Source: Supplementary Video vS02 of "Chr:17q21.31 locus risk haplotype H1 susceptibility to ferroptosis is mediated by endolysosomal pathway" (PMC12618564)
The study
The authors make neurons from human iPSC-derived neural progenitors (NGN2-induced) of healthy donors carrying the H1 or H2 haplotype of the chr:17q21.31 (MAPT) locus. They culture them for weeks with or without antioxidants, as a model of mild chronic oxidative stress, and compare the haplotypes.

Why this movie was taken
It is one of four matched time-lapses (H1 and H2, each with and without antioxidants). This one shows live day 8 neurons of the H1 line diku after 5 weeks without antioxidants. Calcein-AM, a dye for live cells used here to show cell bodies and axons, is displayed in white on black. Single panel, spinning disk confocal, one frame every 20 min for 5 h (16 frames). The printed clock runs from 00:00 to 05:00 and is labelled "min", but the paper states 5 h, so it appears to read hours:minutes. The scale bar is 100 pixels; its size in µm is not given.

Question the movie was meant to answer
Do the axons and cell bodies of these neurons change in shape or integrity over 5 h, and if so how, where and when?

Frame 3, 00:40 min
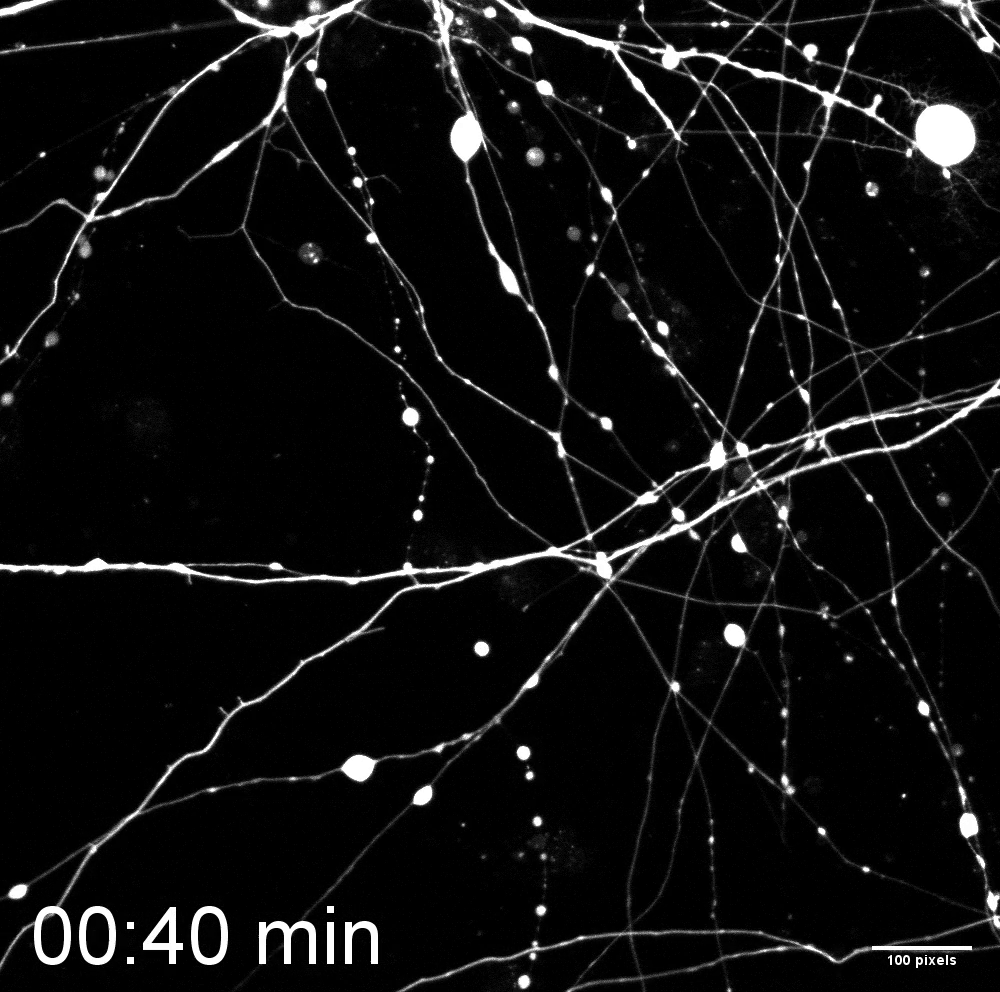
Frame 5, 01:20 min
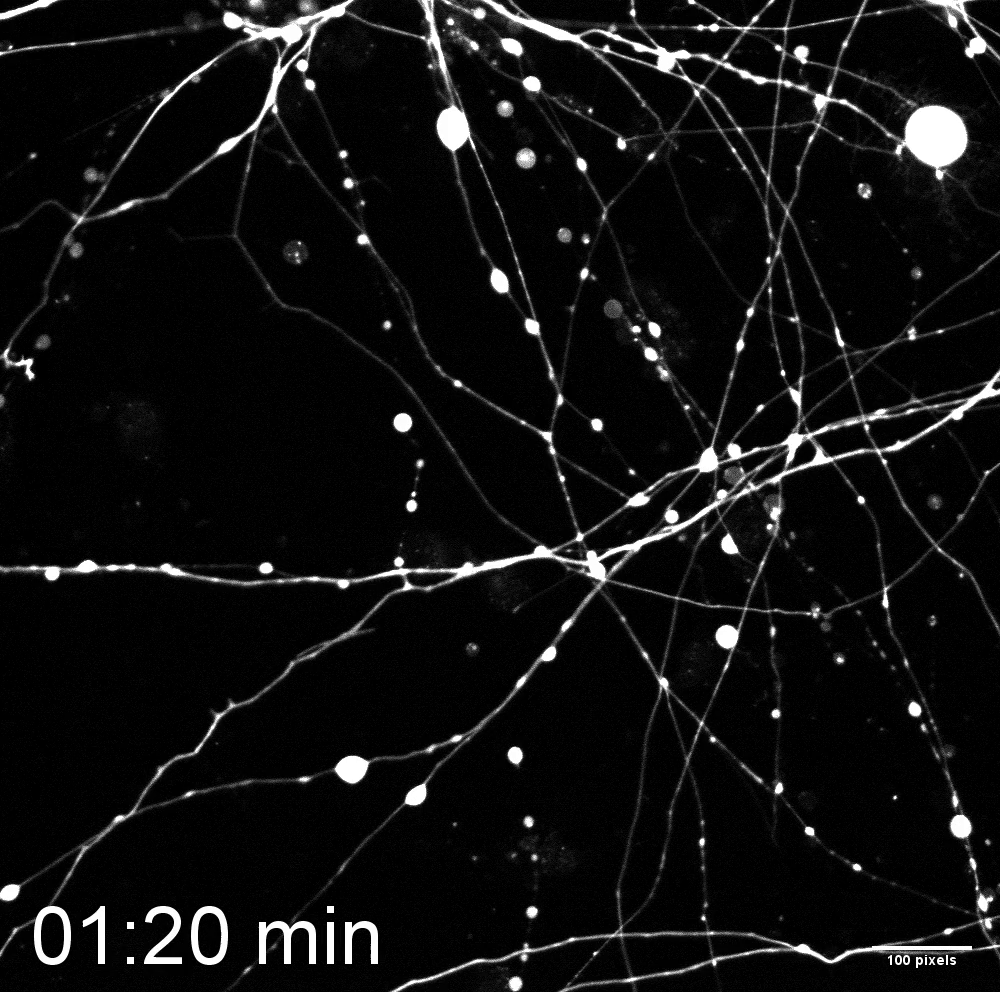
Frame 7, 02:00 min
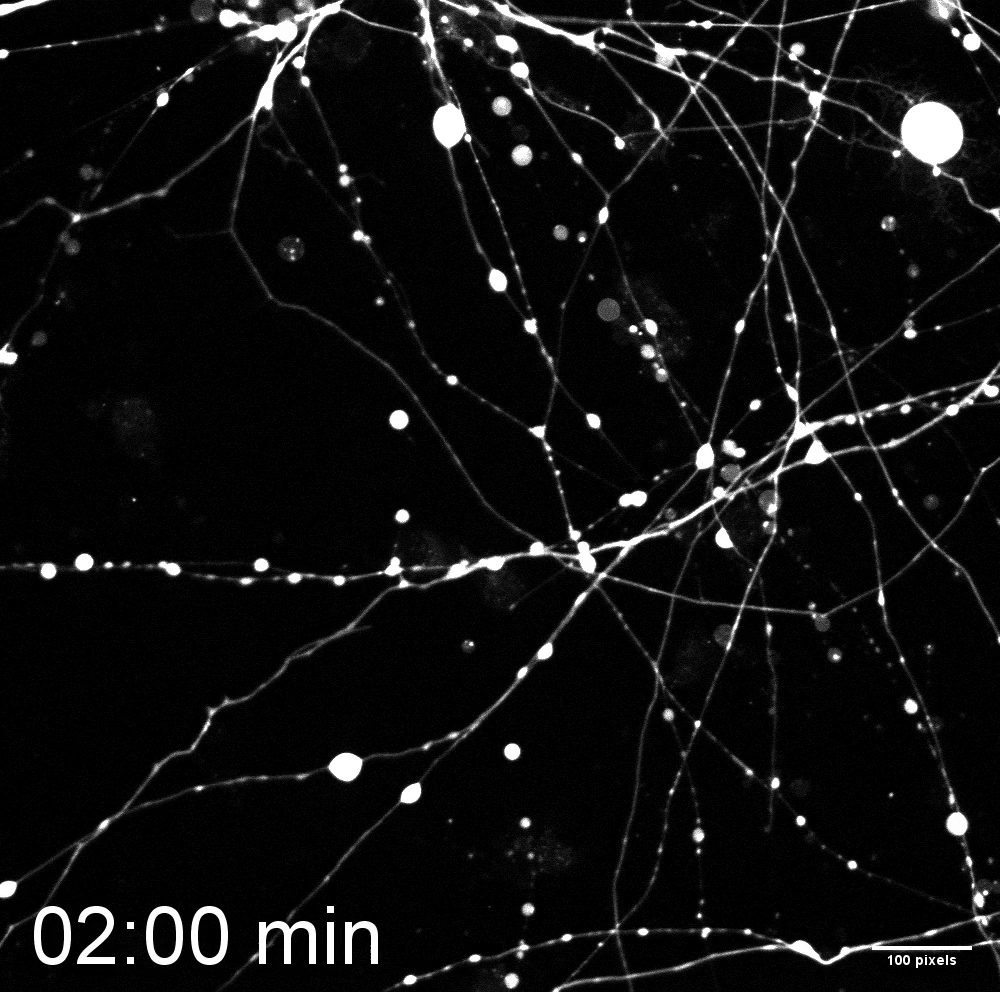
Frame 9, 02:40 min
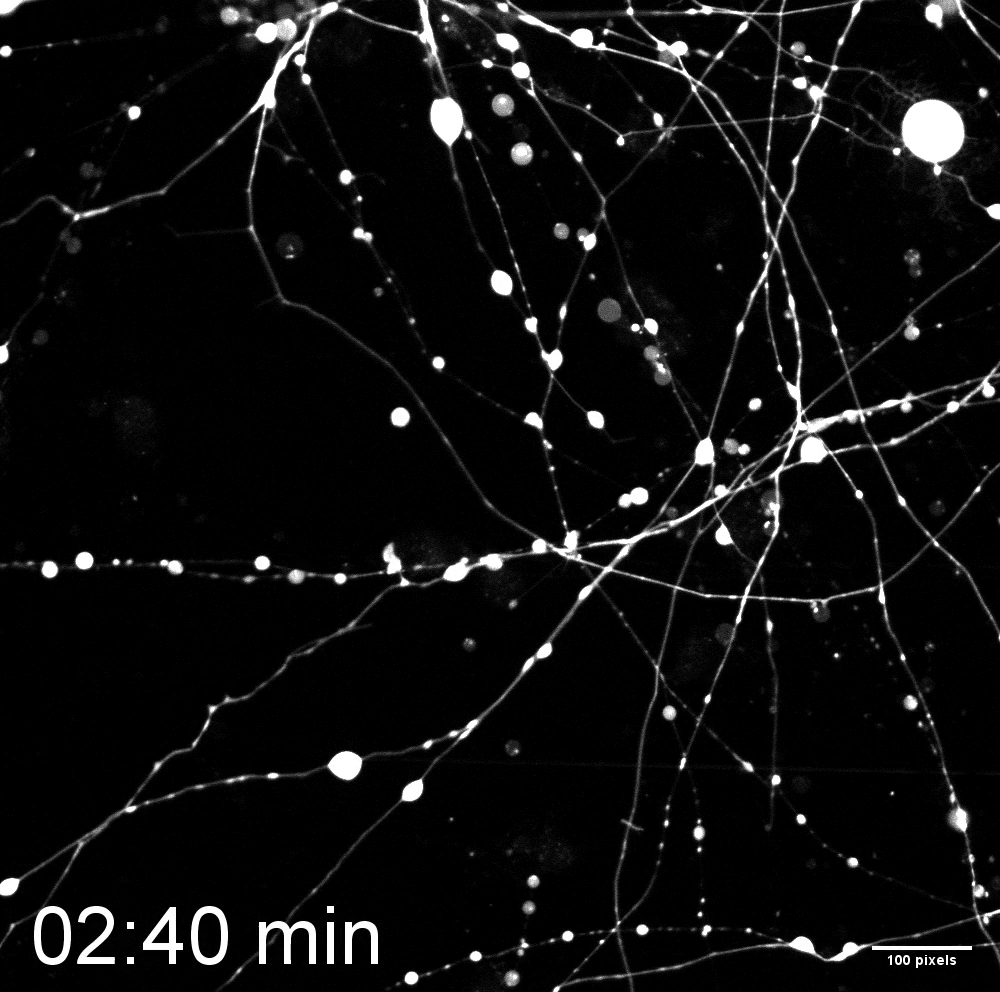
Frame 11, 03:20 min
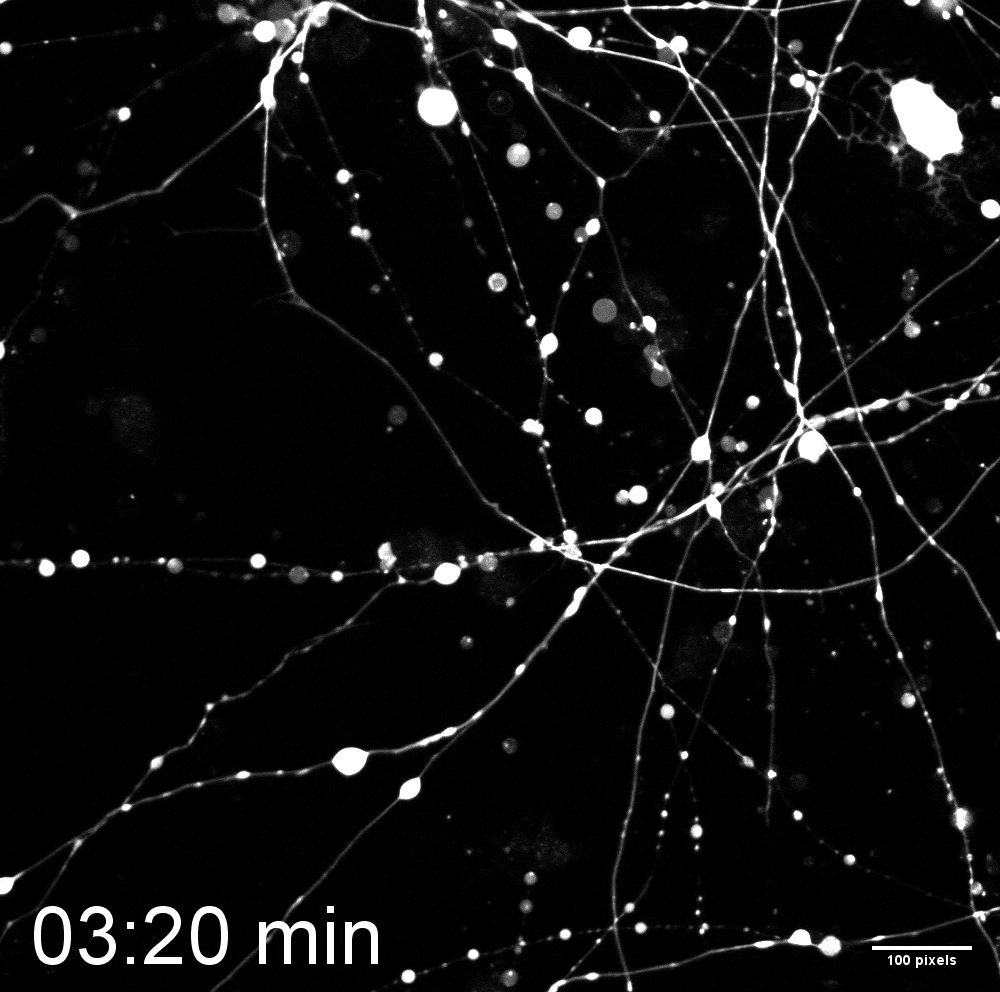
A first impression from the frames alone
A leaked axonal body seems to hold a stable intermediate dye level for about 2 h, then empties in one interval. Seen: a smooth, evenly grey disc is clear by about 01:00-01:20. It keeps nearly the same size and brightness to 03:20, and by 03:40 only a barely visible ring remains. Established: a freely permeable compartment should lose a small dye such as calcein quickly. Inference: failure may have two steps. A bead swells or leaks partially and reseals at a lower dye concentration, then ruptures finally. The notes treat ghosts as a single end state, so this metastable stage is unexplained.

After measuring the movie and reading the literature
Some swelling axonal bodies suddenly lose their dye
In one movie of degenerating human neurons, a smooth grey body beside an axon grew for over two hours and then lost nearly all its dye within one 20-minute step, leaving a thin ring, as did three of its neighbours at nearly the same time, while other grey bodies kept their dye.

What cannot be tested comes first. This movie has no impermeant dye, membrane label, z-stack or second H1 -5wAO repeat at 20 min, so rupture, sealing and cause are inferences. One test I could add went partly against my first reading.

A smooth grey body beside a beaded axon does empty abruptly. Its radius grows from 8.9 to 12.3 pixels over frames 4-11, so its size is not stable. Between frames 11 and 12 its centre falls from 98 to 6, near background, and a concentric ring remains, far above the empty-field control. Loss of focus is therefore unlikely.

Its raw brightness also rises, but so does that of most dim cell remnants, and the frame-to-frame changes of four discs move together (r 0.82-0.97). I no longer claim that the body takes on dye. Set against the remnants, its grey level is about steady, which supports that part of the first reader's description.

Three neighbours also swell and become rings, one at frames 10-11 and two with the target at 11-12. They were found through their rings, so I counted again without using the outcome. Of 8 smooth discs picked at frame 9, 3 emptied to rings at 11-12, 4 stayed grey to the end and 1 was lost from view. Emptying is one fate among several. Other bodies fade slowly or drop from saturation to a lasting grey.

The leak-and-reseal idea needs a bright body that dims, stays grey and then empties. No single body shows all of this; the target was already grey when first resolved. A single late membrane failure of a swollen body is the simpler reading, at about 65%.

The near-simultaneous emptying is the least ordinary part. Random timing would put all four in two adjacent intervals with a chance of 0.006 to 0.025, depending on the allowed window. It was noticed afterwards in one field, and a shared disturbance is possible.

The three control movies have almost no such bodies by the same detector (0 or 1 per sampled frame), so they say nothing on how bodies empty. The paper describes bleb growth and axon thinning; I found no account of emptying in the text passages, Figs 1 and 4 or searched supplements. Fig. S1 could not be displayed. Growth and rupture of axonal spheroids is known from injured mouse axons, and lysis after swelling from ferroptotic cells. This is a new case of a known kind.

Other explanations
1) First reader: partial leak, reseal at lower dye, then rupture. About 15%. For: after common-mode comparison the grey level is roughly steady, and bead (406,408) does drop to a lasting grey level. Against: the target is already grey when first resolved, so no first leak was seen; (406,408) had not emptied by frame 16. No single body shows both steps.
2) Left focus at frame 12. About 3%. Against: sharp concentric ring in frames 12-15.
3) Growth is the optical section moving towards the equator. About 12%. For: no z-stack, and shared brightness changes could partly be focus. Against: flat profile and sharp edge in each frame; four bodies grow.
4) Shared gain, illumination or focus change explains the brightness rise. Likely for a large part of it (about 60%): discs covary at r 0.82-0.97 and remnants rise too. Against a pure gain effect: unsaturated-pixel median flat at 59-66, registered-pixel ratios mostly below 1 up to frame 11, and other bodies fade. It cannot explain the emptying.
5) Shared disturbance triggers the emptying (medium movement, light damage). About 20%, compatible with rupture. For: 3 of 4 in one interval, and the round soma at upper right becomes spiky at frame 11. Against: no stage jump, and 4 of 8 discs survive the same interval to the end.

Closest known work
Nearest: PMC7508847 (opened). Injured mouse sympathetic axons grow spheroids that then rupture; 3 kDa dextran enters 63.6% of spheroids by 90 min. Same: growth, then membrane failure of axonal spheroids. Left as new: human neurons under antioxidant loss, dye loss in single bodies followed over time, an outline that persists, and neighbours emptying nearly together.
PMC12401683 (opened): detached apoptotic bodies of macrophages stay intact first, then lyse, regulated by NINJ1. Same: delayed lysis of a membrane body. Differs: cell type, apoptosis, mostly population assays.
PMC8167089 (opened): ferroptotic cells swell osmotically and burst, with ESCRT-III repair opposing. Whole non-neuronal cells.
PMC10657445 (opened): swelling activates NINJ1 in ferroptosis. Whole cells.
PMC10987646 (abstract only): NINJ1 in ferroptotic rupture.

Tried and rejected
Withdrawn: that the bodies gain about fourfold dye, and that display gain is excluded (a check shows shared fluctuations and brightening remnants). Withdrawn: "4 of 4 smooth bodies end this way", since they were chosen by outcome; the outcome-blind count is 3 of 8. Automated ring census: a check gave no output and a check returned 38-310 hits per frame, so unusable. Loss census of saturated bodies missed the smooth discs. Early control tracks were not used as matches. Sibling disc could not be traced through overlapping beads. Var/mean noise test uninformative. Bodies E and F do not show the course.

